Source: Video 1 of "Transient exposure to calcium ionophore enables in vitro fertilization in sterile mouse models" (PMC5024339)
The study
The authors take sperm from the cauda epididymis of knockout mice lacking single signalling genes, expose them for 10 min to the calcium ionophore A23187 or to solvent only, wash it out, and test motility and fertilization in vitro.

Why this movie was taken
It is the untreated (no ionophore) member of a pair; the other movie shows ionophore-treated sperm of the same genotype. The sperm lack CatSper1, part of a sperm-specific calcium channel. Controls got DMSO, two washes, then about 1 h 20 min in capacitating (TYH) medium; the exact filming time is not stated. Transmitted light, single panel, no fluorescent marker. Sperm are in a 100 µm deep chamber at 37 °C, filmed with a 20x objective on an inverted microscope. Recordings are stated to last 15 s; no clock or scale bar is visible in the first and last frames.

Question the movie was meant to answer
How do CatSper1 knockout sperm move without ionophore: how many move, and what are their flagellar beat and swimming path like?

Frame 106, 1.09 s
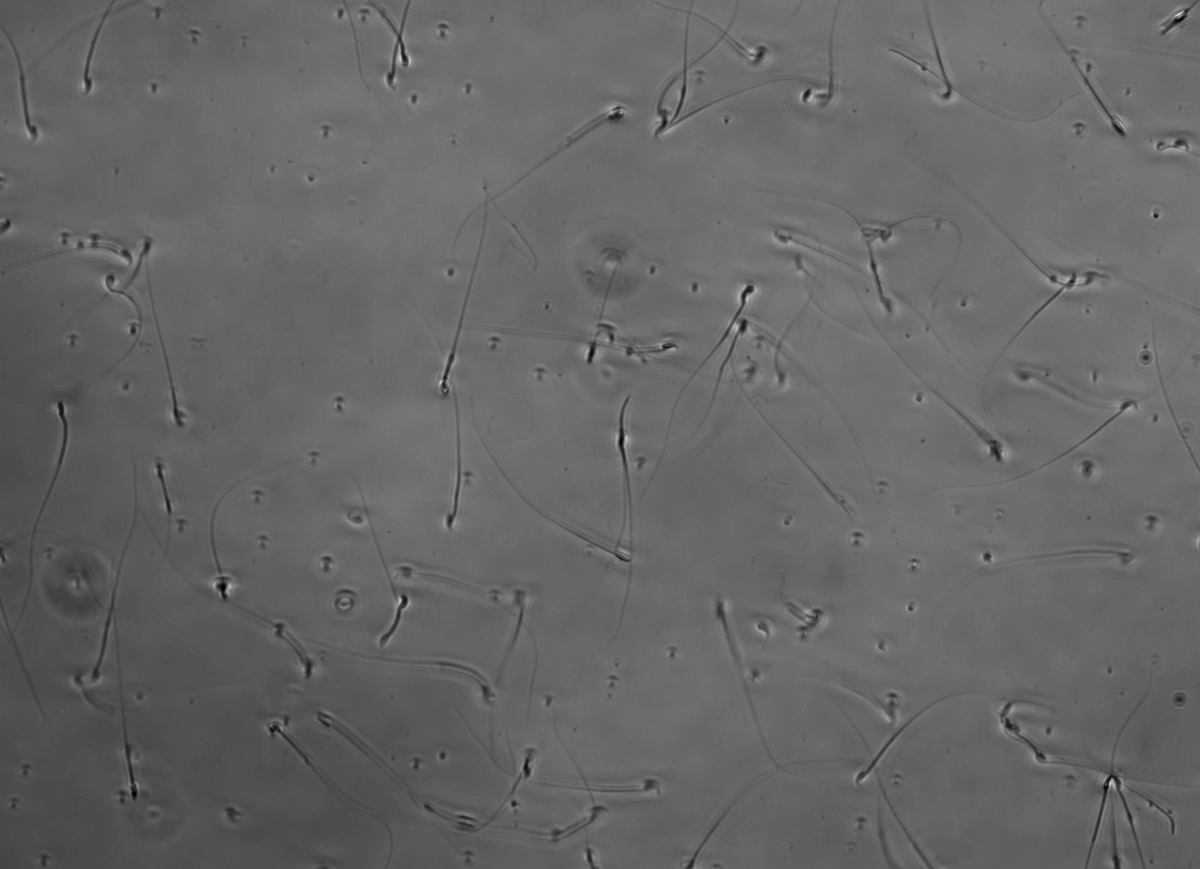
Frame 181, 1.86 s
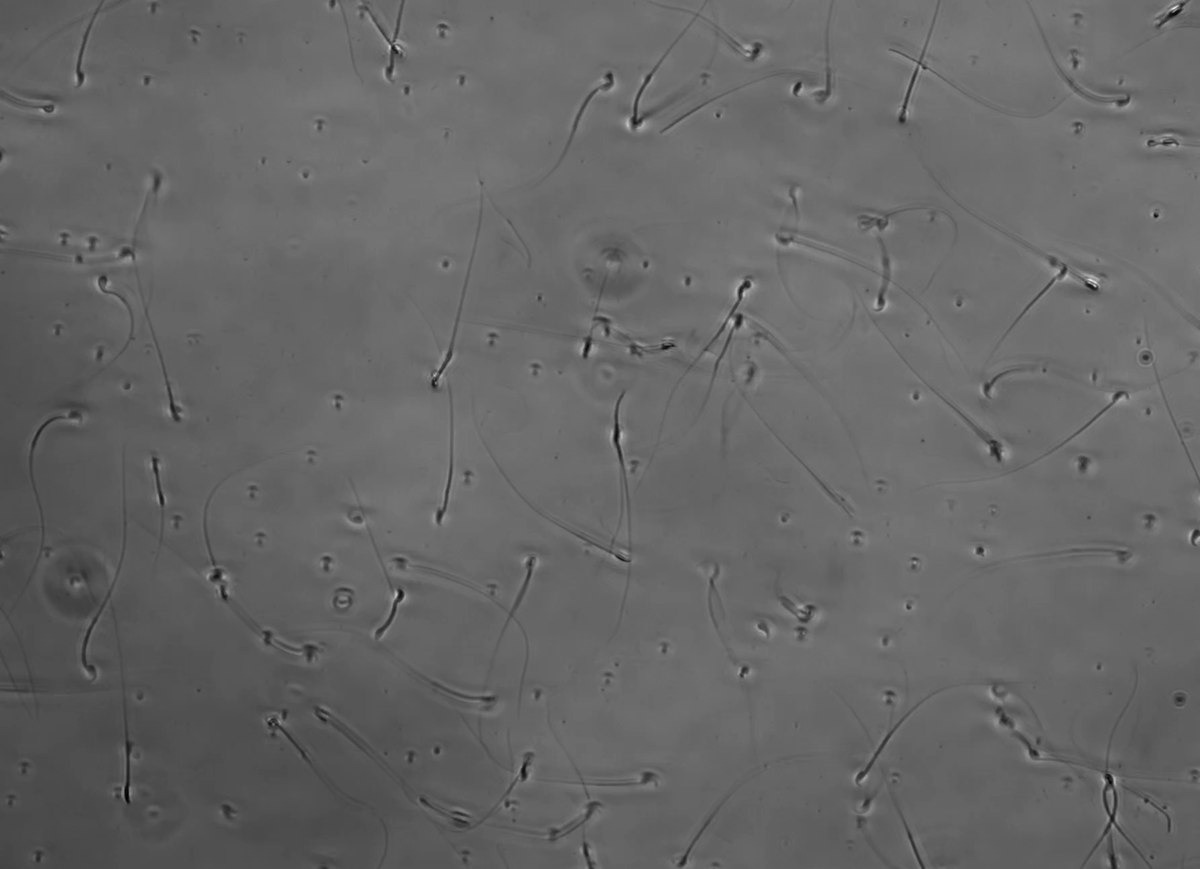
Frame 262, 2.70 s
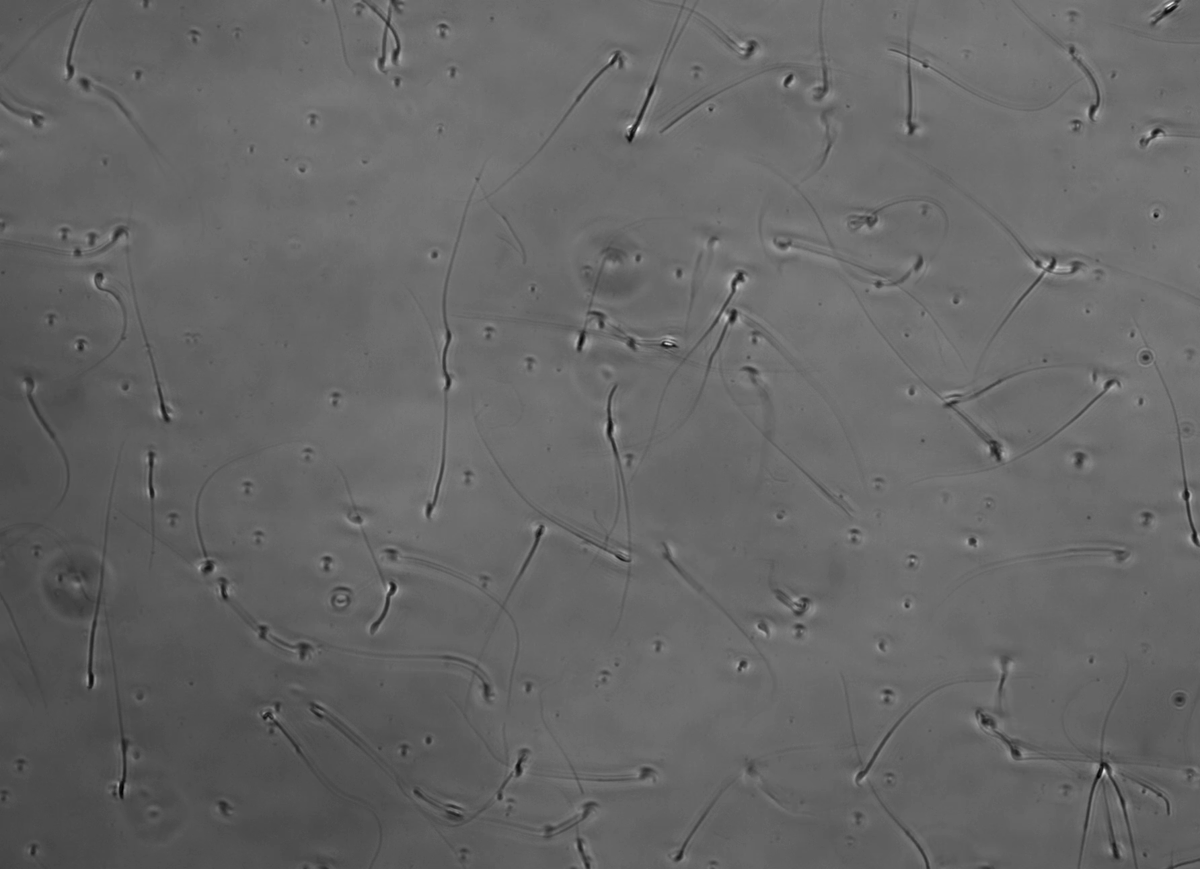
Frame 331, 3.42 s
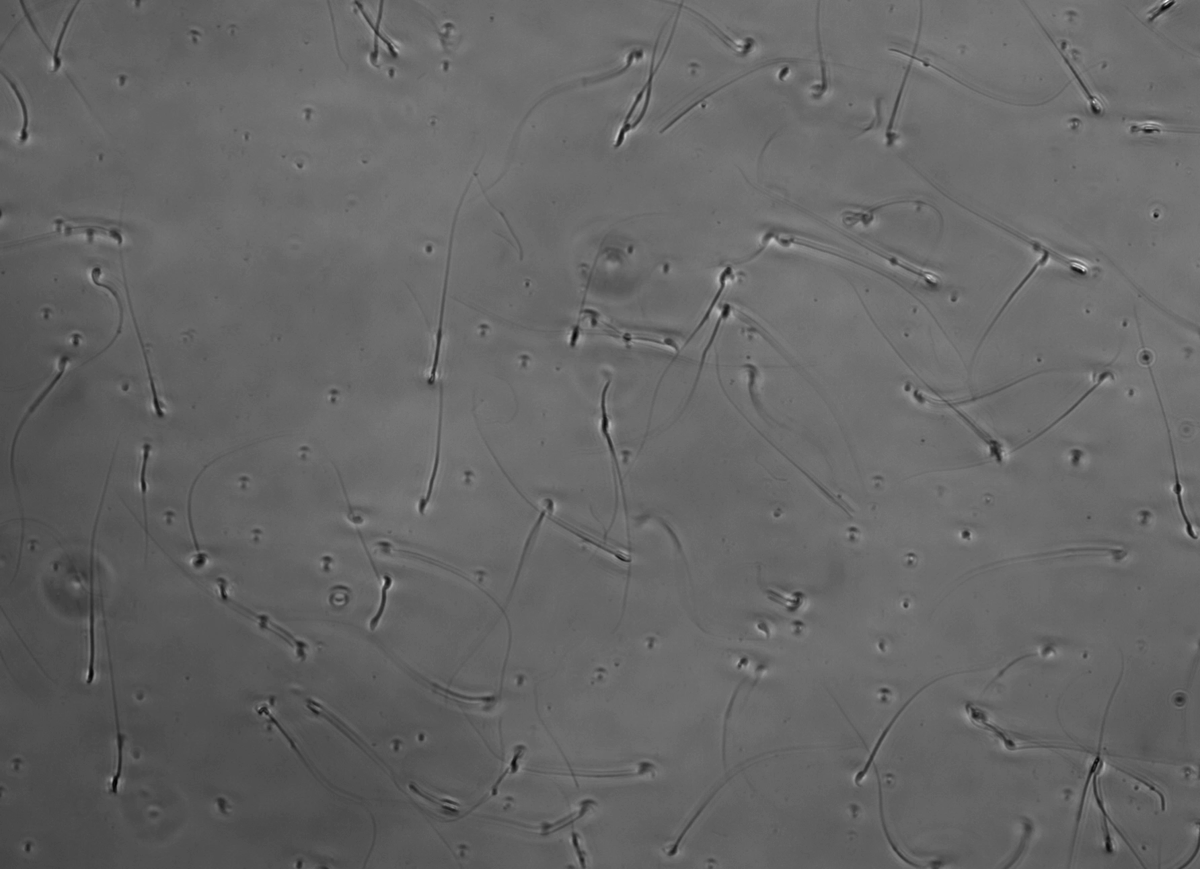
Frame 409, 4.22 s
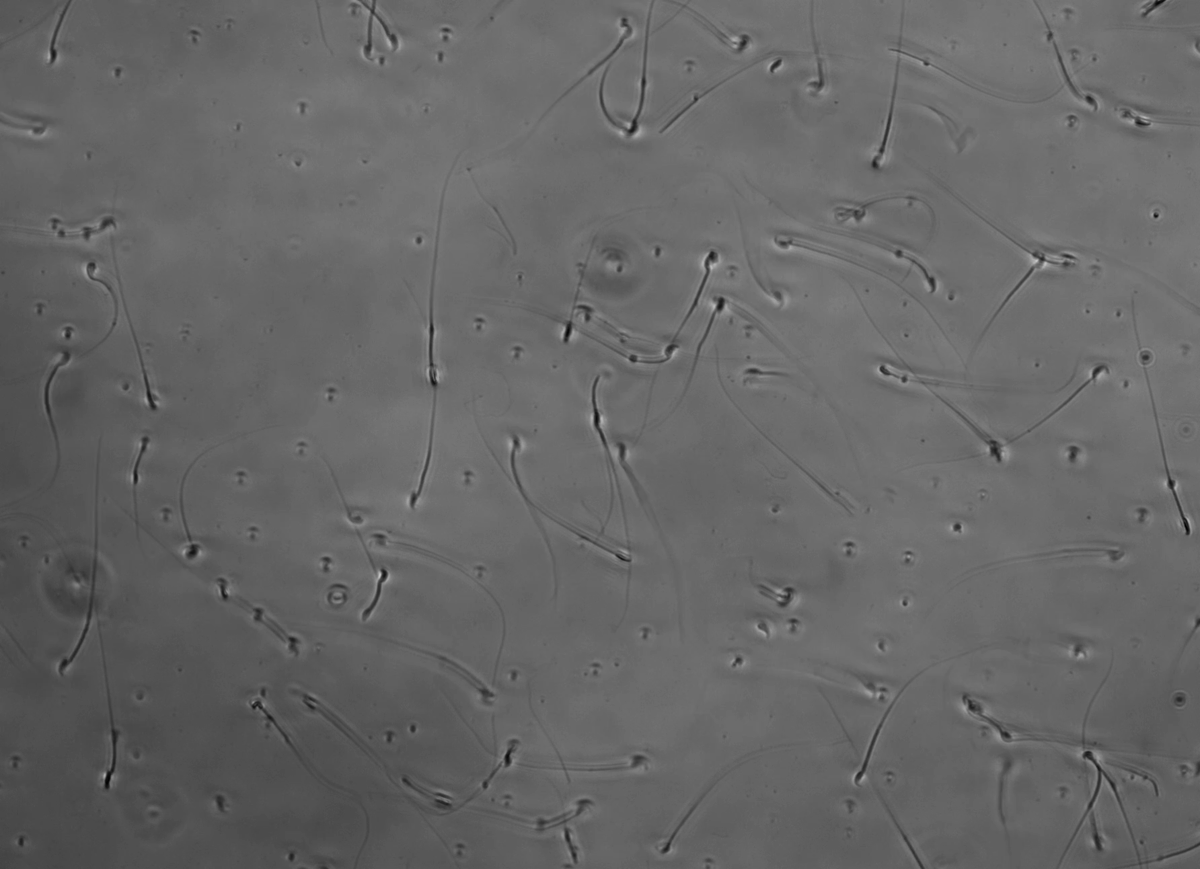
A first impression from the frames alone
A head-attached CatSper1-null sperm turns around its head in one direction for more than a full turn. Seen: the head keeps nearly the same place for 15 s while debris drifts past. The tail points down-left at about 0.85 s, down at 2.6 s, right at about 4 s, up at 6.4 s, left at 8.4-9.4 s, down again at 11.1 s, right at 12.9 s and up again at 15 s. The turn is therefore one-handed, roughly 8.5 s per revolution. The notes saw only a midpiece swinging both ways. Known: a symmetric beat about a tethered head should give little net rotation. Inference: a persistent beat asymmetry survives without CatSper Ca2+ entry, and the turning rate is less sensitive to sparse image sampling than the beat is.

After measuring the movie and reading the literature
Stuck calcium-channel-mutant sperm circles its own head
One mouse sperm lacking the CatSper1 calcium channel, stuck by its head, swept its beating tail counterclockwise about one and a half turns in 15 seconds, a behaviour ('spinning') already described for head-attached mouse sperm, including sperm in medium without added calcium.

First, what could not be tested: the beat itself (about 12 distinct images per second), the side of the head facing the viewer, and wild-type or calcium-free controls. The cause of the turning is therefore inferred. What is seen is one cell.

A sperm that cannot roll because its head is stuck is a natural torque meter: any bias in its beat accumulates as rotation about the attachment. In the untreated CatSper1-null movie one blurred sperm does this. Its head stays put while the tail goes down-left, down, right, up, left, down, right and up again, through intermediate angles. The tail angle climbs steadily from 225 to about 718 degrees between 0.9 and 13.4 s, close to 40 degrees per second and 9 s per turn, with beat-sized swings superimposed. The tracker fails after 13.5 s when another cell arrives; by eye the total is about 1.5 turns.

The count is 1 of 7 spots measured in three movies. Another head-held beating sperm in the same movie swings without net turning, as do one in Movie 4 and, while unobscured, one in Movie 2; one is nearly still and two are unreadable, one of them with an ambiguous partial rise. Turning is thus neither imposed by the method nor general among attached cells. A wider census failed its positive control, so no frequency can be given. Drift is up-left and uneven, roughly 3-8 px/s, too slow by several-fold to turn the tail at this rate and expected to align it instead (inference).

The paper uses this movie only to show lack of hyperactivation; its text passages, Fig. 2 and supplement do not treat attached cells. The behaviour is known. Babcock and colleagues named it 'spinning': mouse sperm tethered at the base of the head turn about the attachment, counterclockwise or clockwise according to the side of the head facing the viewer, while others do not spin; their spinning example is in medium without added calcium. Tethered human sperm also revolve, through a second-harmonic component of the beat.

That some beat bias survives loss of CatSper is plausible but not demonstrated: rotation implies net torque (inference), not mean curvature rather than temporal asymmetry or a tilted beat. It would not surprise, since CatSper-null sperm keep a basal beat and CatSper-blocked sperm retain a small asymmetry. What remains new is the genotype, in one cell. Filming many tethered null and wild-type sperm at 200 frames/s or more, scoring head side, would decide whether CatSper changes spinning.

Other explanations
(1) Second-harmonic (temporal) beat asymmetry rather than mean curvature, as in tethered human sperm turning at 0-0.5 Hz (here about 0.11 Hz): not distinguishable; about 30% as the torque source within the main explanation. (2) Hydrodynamic chirality of an out-of-plane beat (the cell is out of focus): about 20% as source, untested. (3) Passive turning by flow: under 5%. Followed templates drift up-left but not uniformly, about 3 to 8 px/s. Even 8 px/s acting 50 px out on the tail gives only about 9 deg/s against 40 deg/s, and flow should align the tail, not carry it round (arithmetic and inference). (4) Two cells alternating: under 3%; one tail is followed throughout, though neighbours cross. (5) Aliasing: under 3%; intermediate angles are all seen.

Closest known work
Nearest: PMC4354980 (Babcock 2014; passages opened). Same: mouse sperm tethered at the base of the head spin about the attachment, CCW in right-cheek and CW in left-cheek orientation; spinning example in medium without added Ca2+; other tethered sperm do not spin. Differs: no CatSper-null spinning in the passages read. What is left as new: the genotype, in 1 cell, in Ca2+-containing medium. PMC5680276 (opened): tethered human sperm revolve through the second harmonic; other species, CatSper present. PMC2729922 (opened): CatSper-null sperm keep a basal beat, blocked sperm a lower asymmetry; no spinning in passages read. PMC5362262 (opened): tethered CatSperz-null waveforms and sperm rotation rate; no turning about an attachment in passages read.

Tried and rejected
Whole-field rotation detector failed its positive control: the target was not in its top 10, so its lists and negatives are discarded (an earlier run, printed nothing). First tracker locked onto a drifting neighbour until about 7 s; its 411 deg and 28 deg/s are not used. Whole-run fit of a check (42 deg/s, 522 deg) includes the corrupted end and is not used. Head-centroid measure shifted 3-7 px, contaminated by passing tails; head fixity therefore rests on the image sheets. Template following of a dot near the head gave 5 px/s drift each way, although a dot beside the head stays put by eye; that template probably slid to another object, so drift values are rough. A check crashed on memory.

